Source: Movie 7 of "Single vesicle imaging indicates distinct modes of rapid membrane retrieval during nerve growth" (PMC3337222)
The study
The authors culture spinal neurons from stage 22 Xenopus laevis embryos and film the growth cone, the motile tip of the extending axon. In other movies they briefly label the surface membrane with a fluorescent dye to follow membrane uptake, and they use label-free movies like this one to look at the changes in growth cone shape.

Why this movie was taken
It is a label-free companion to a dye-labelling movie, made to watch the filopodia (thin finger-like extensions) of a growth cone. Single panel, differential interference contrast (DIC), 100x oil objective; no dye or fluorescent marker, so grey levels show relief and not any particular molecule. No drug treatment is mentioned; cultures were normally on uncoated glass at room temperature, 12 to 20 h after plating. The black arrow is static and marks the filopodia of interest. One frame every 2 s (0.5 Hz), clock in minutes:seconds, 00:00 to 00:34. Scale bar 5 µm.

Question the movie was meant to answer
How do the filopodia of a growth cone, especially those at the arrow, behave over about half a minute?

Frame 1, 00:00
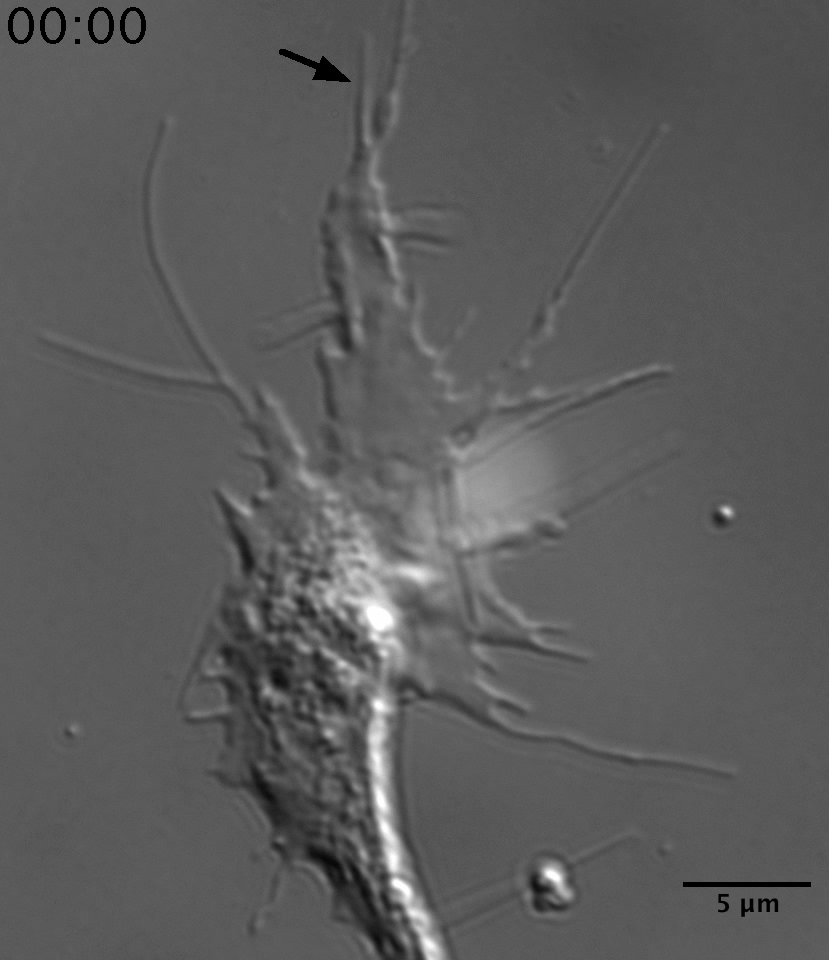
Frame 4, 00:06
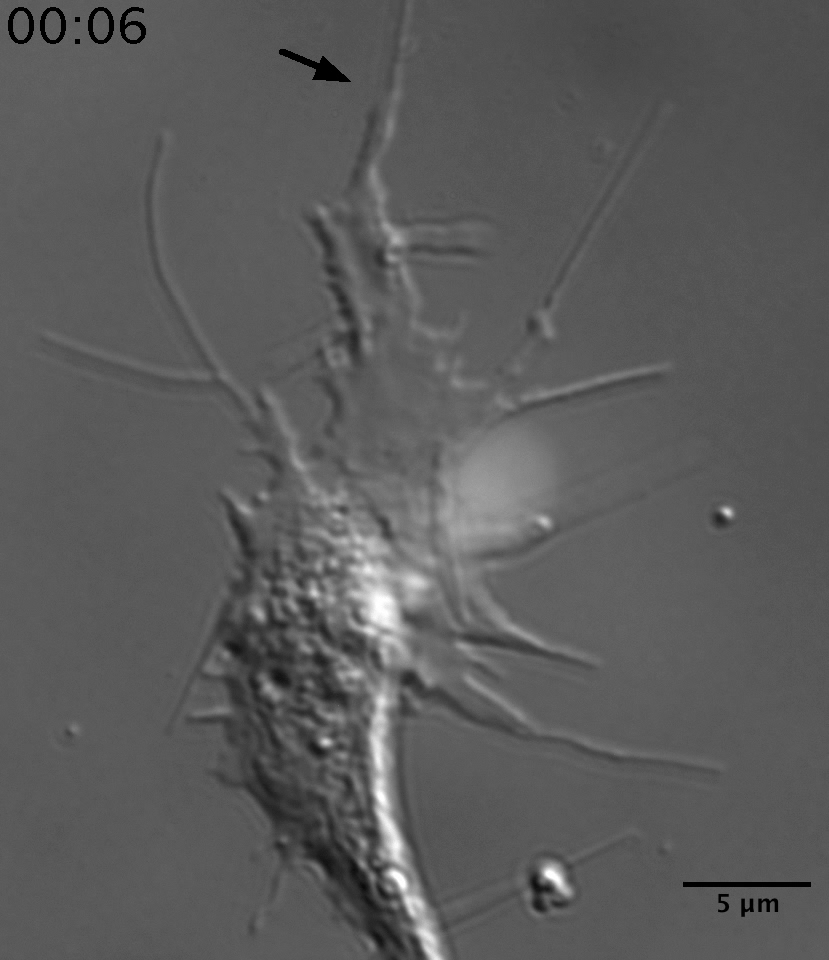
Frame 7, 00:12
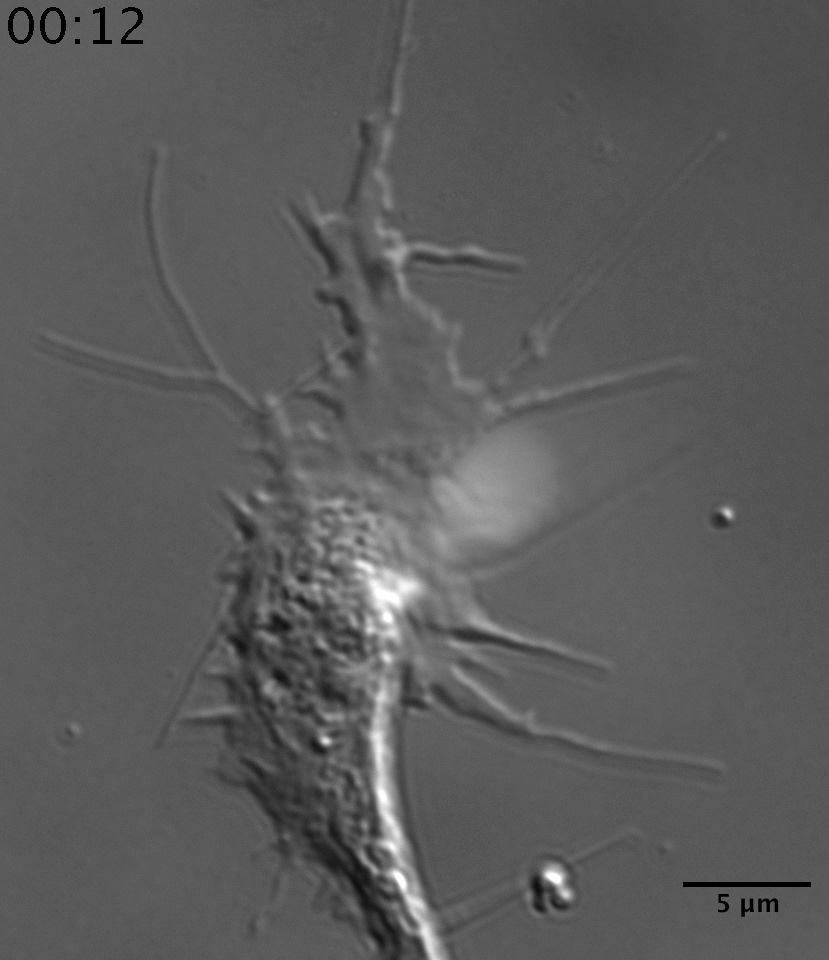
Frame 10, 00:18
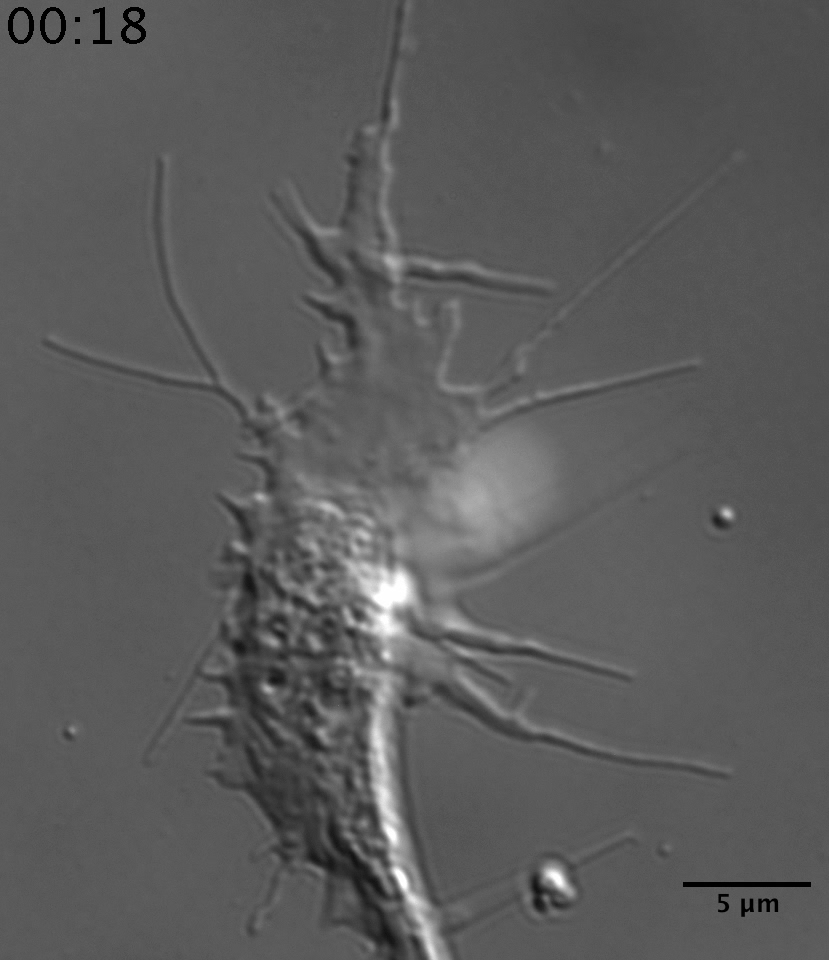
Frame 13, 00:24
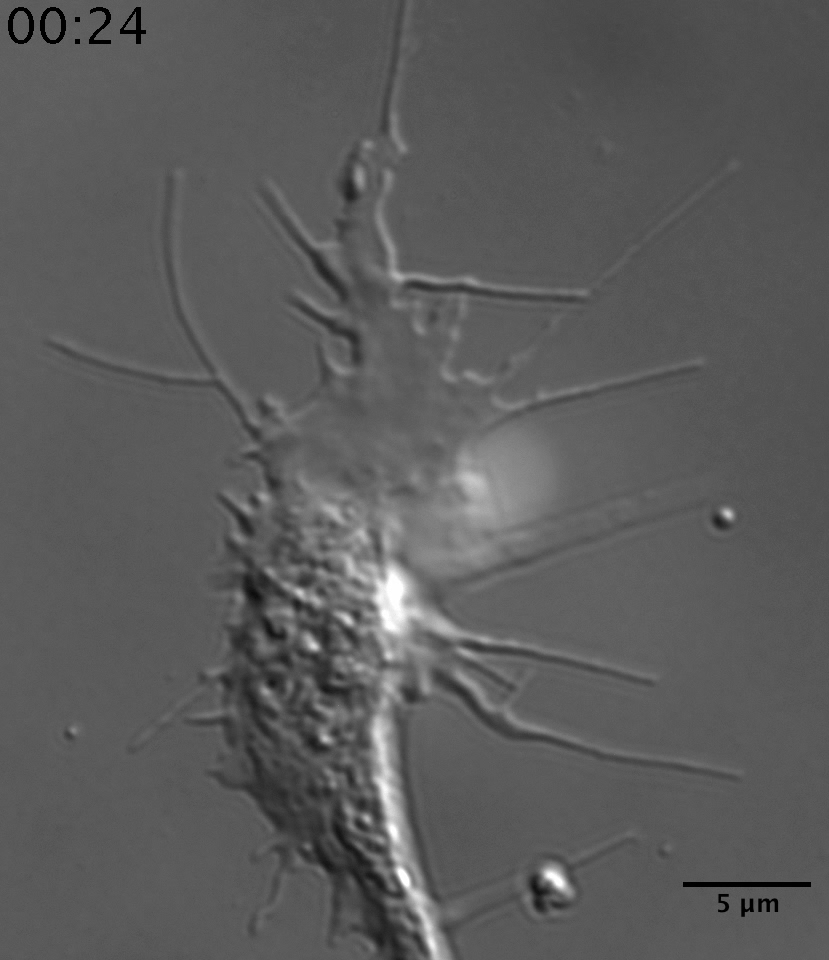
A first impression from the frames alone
Most filopodial swings share one rotational sense around the growth cone. Seen: in image orientation the clear sideways movements are mostly clockwise. The shorter arrowed shaft leans onto its neighbour (00:00-00:06). The beaded filopodium swings from about 56 to 44 degrees above horizontal by 00:16. The pair ahead of the neck sweeps toward the axon (00:20-00:26) and swings the same way again by 00:32. The loose shaft on the opposite margin swings forward (00:26-00:28), and the flank filopodium tilts the same way as it drifts. One slender filopodium on the tongue's other flank goes the opposite way, and several do not swing. Tips move rearward on one side and forward on the other, so uniform medium drift or rearward actin flow alone cannot explain the pattern. Known: in mammalian growth cones, filopodia can rotate about their axis with a fixed handedness driven by class V myosin. Inference: a similar chiral drive on weakly attached shafts could bring neighbours into contact and so promote zippering. The sample is small, and the image may be mirrored.

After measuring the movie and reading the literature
Clockwise filopodia swings: no more than chance
In this half-minute clip 5 of the 6 larger filopodial swings turn clockwise, but that is within chance, and longer films of the same cell and one other cell show 17 clockwise against 14 counter-clockwise swings, so no shared handed drive is established, although a weak bias is not excluded.

What could not be tested comes first: there is no 3D imaging, no myosin V inhibition, no verified image handedness, and only two growth cones. What could be tested did not support a handed drive.

Filopodia, the fingers of a nerve growth cone, search the surroundings by growing, shrinking and swinging sideways. The first reader saw most swings go clockwise. The swings are real. Of 15 fitted filopodia, six swing by 10 degrees or more, five clockwise (loose left shaft +64, right pair +24, beaded +16, arrowed about +12, right-mid +10) and one counter-clockwise (-10). Most of the rest barely turn, including the flank shaft the reader listed. The stage is still.

Five of six is within chance (p=0.22), and the margin falls to 6 v 4 if small turns of 3 degrees count. A flow fit that needs no choice of filopodia finds no net rotation here, yet recovers a rotation injected as a control. A rearward sweep of tips would predict the same number, five of six; the loose left shaft alone separates the two ideas. That shaft's base is carried back while its tip hardly follows; it then pivots on a neighbouring spike, defocuses and jumps about 35 degrees in one step. Lever or release is my inference.

Longer filming is the better test. Movie 5 continues this recording: 11 clockwise, 7 counter-clockwise, with single shafts reversing. One other growth cone (Movies 3 and 9) gives 6 and 7; a lower-right shaft swings 71 degrees one way, and one at the same site 84 degrees the other way in the other movie. In all, 17 of 31 are clockwise (p=0.72). The rearward rule also scores only 17 of 31, so it is no general explanation either.

Two results go against my reading. The largest swings elsewhere (30 degrees or more) are 6 v 2 clockwise. The flow rotation term is above zero in both movies of the second cell, though it leans negative in Movie 5 of this cell. A weak bias therefore remains possible.

The paper uses this movie for fusion of the arrowed filopodia (Figure 5B); Figures 3, 4 and 6 show the other DIC movies, and none reports a sense of swing. Right-screw rotation of growth cone filopodia is already established in 3D, and handed tip rotation in other cells.

I conclude that a mixture of independent events agreed in sign over 34 seconds, about 0.8 likely; a chiral drive about 0.13.

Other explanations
1. Chiral (right-screw, myosin V-like) drive on loose shafts, about 0.13. For: 5 of 6 here, 6 of 8 of the largest swings elsewhere, the positive rotation term in Movies 3 and 9, and known right-screw rotation of mammalian growth cone filopodia. Against: 17 of 31 overall, no net rotation in this movie, opposite sign of the term in the same cell in Movie 5, reversals of single shafts. In Movie 3 lamellipodial ridges turn too, so its term is not filopodia alone. Motor and image handedness untested.

2. Rearward sweep of all tips as the single cause, about 0.04. For: strong rearward term here, and it predicts 5 of 6 swings (clockwise right, counter-clockwise left), exactly as many as the chiral idea; only the loose left shaft fails it. Against: it also predicts only 17 of 31 swings in the other movies. It may contribute here but is not a general rule.

3. Medium flow or stage drift, below 0.02: debris static, tips move differently on the two sides. Dye or bead flow was not imaged.

4. Rotation of the whole growth cone, below 0.02: rotation term near zero, eight segments within 5 deg.

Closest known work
Nearest opened: PMC5736583 (passages), 3D DIC of neuronal growth cones, n=8: filopodia retract and rotate right-screw, and this is said to drive clockwise neurite growth. Same: handed filopodial rotation in label-free DIC. Differs: 3D axial rotation, with statistics that hold. Left as new: at most a possible weak bias in Xenopus spinal neurons, not shown here.

PMC8960877 (passages opened): of 68 filopodial tips, 51% counter-clockwise seen from the tip, 9% clockwise, 40% unclear. Same: lateral sweeping with a handed majority. Differs: other cell types, 3D tracking.

Tamada et al. 2010, J Cell Biol: cited in both; not opened (the id I tried was not in the collection); its class V myosin link is from memory.

PMC3337222, the source paper (opened): detachment and fusion, no rotation.

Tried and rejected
Stage drift: rejected. Repeated frames: none. Movie 5 as an independent cell: rejected, three shared frames. Whole-cone rotation: rejected. Rearward sweep as the general explanation, which I favoured at first: it fits 5 of 6 here but 17 of 31 elsewhere, so I dropped it as the single cause.

Limits: hand-seeded fits on defocused shafts are good to perhaps 3-5 deg (estimate). Selection in the other movies was mine and not blinded, and some identities were lost at crossings. Swings within a cell are not independent. There are only two cells. The flow fit mixes tilt with translation. The arrowed shaft's +12 is taken from its fitted trace, not the median-based net (+5), which is pulled by its frame-2 value.

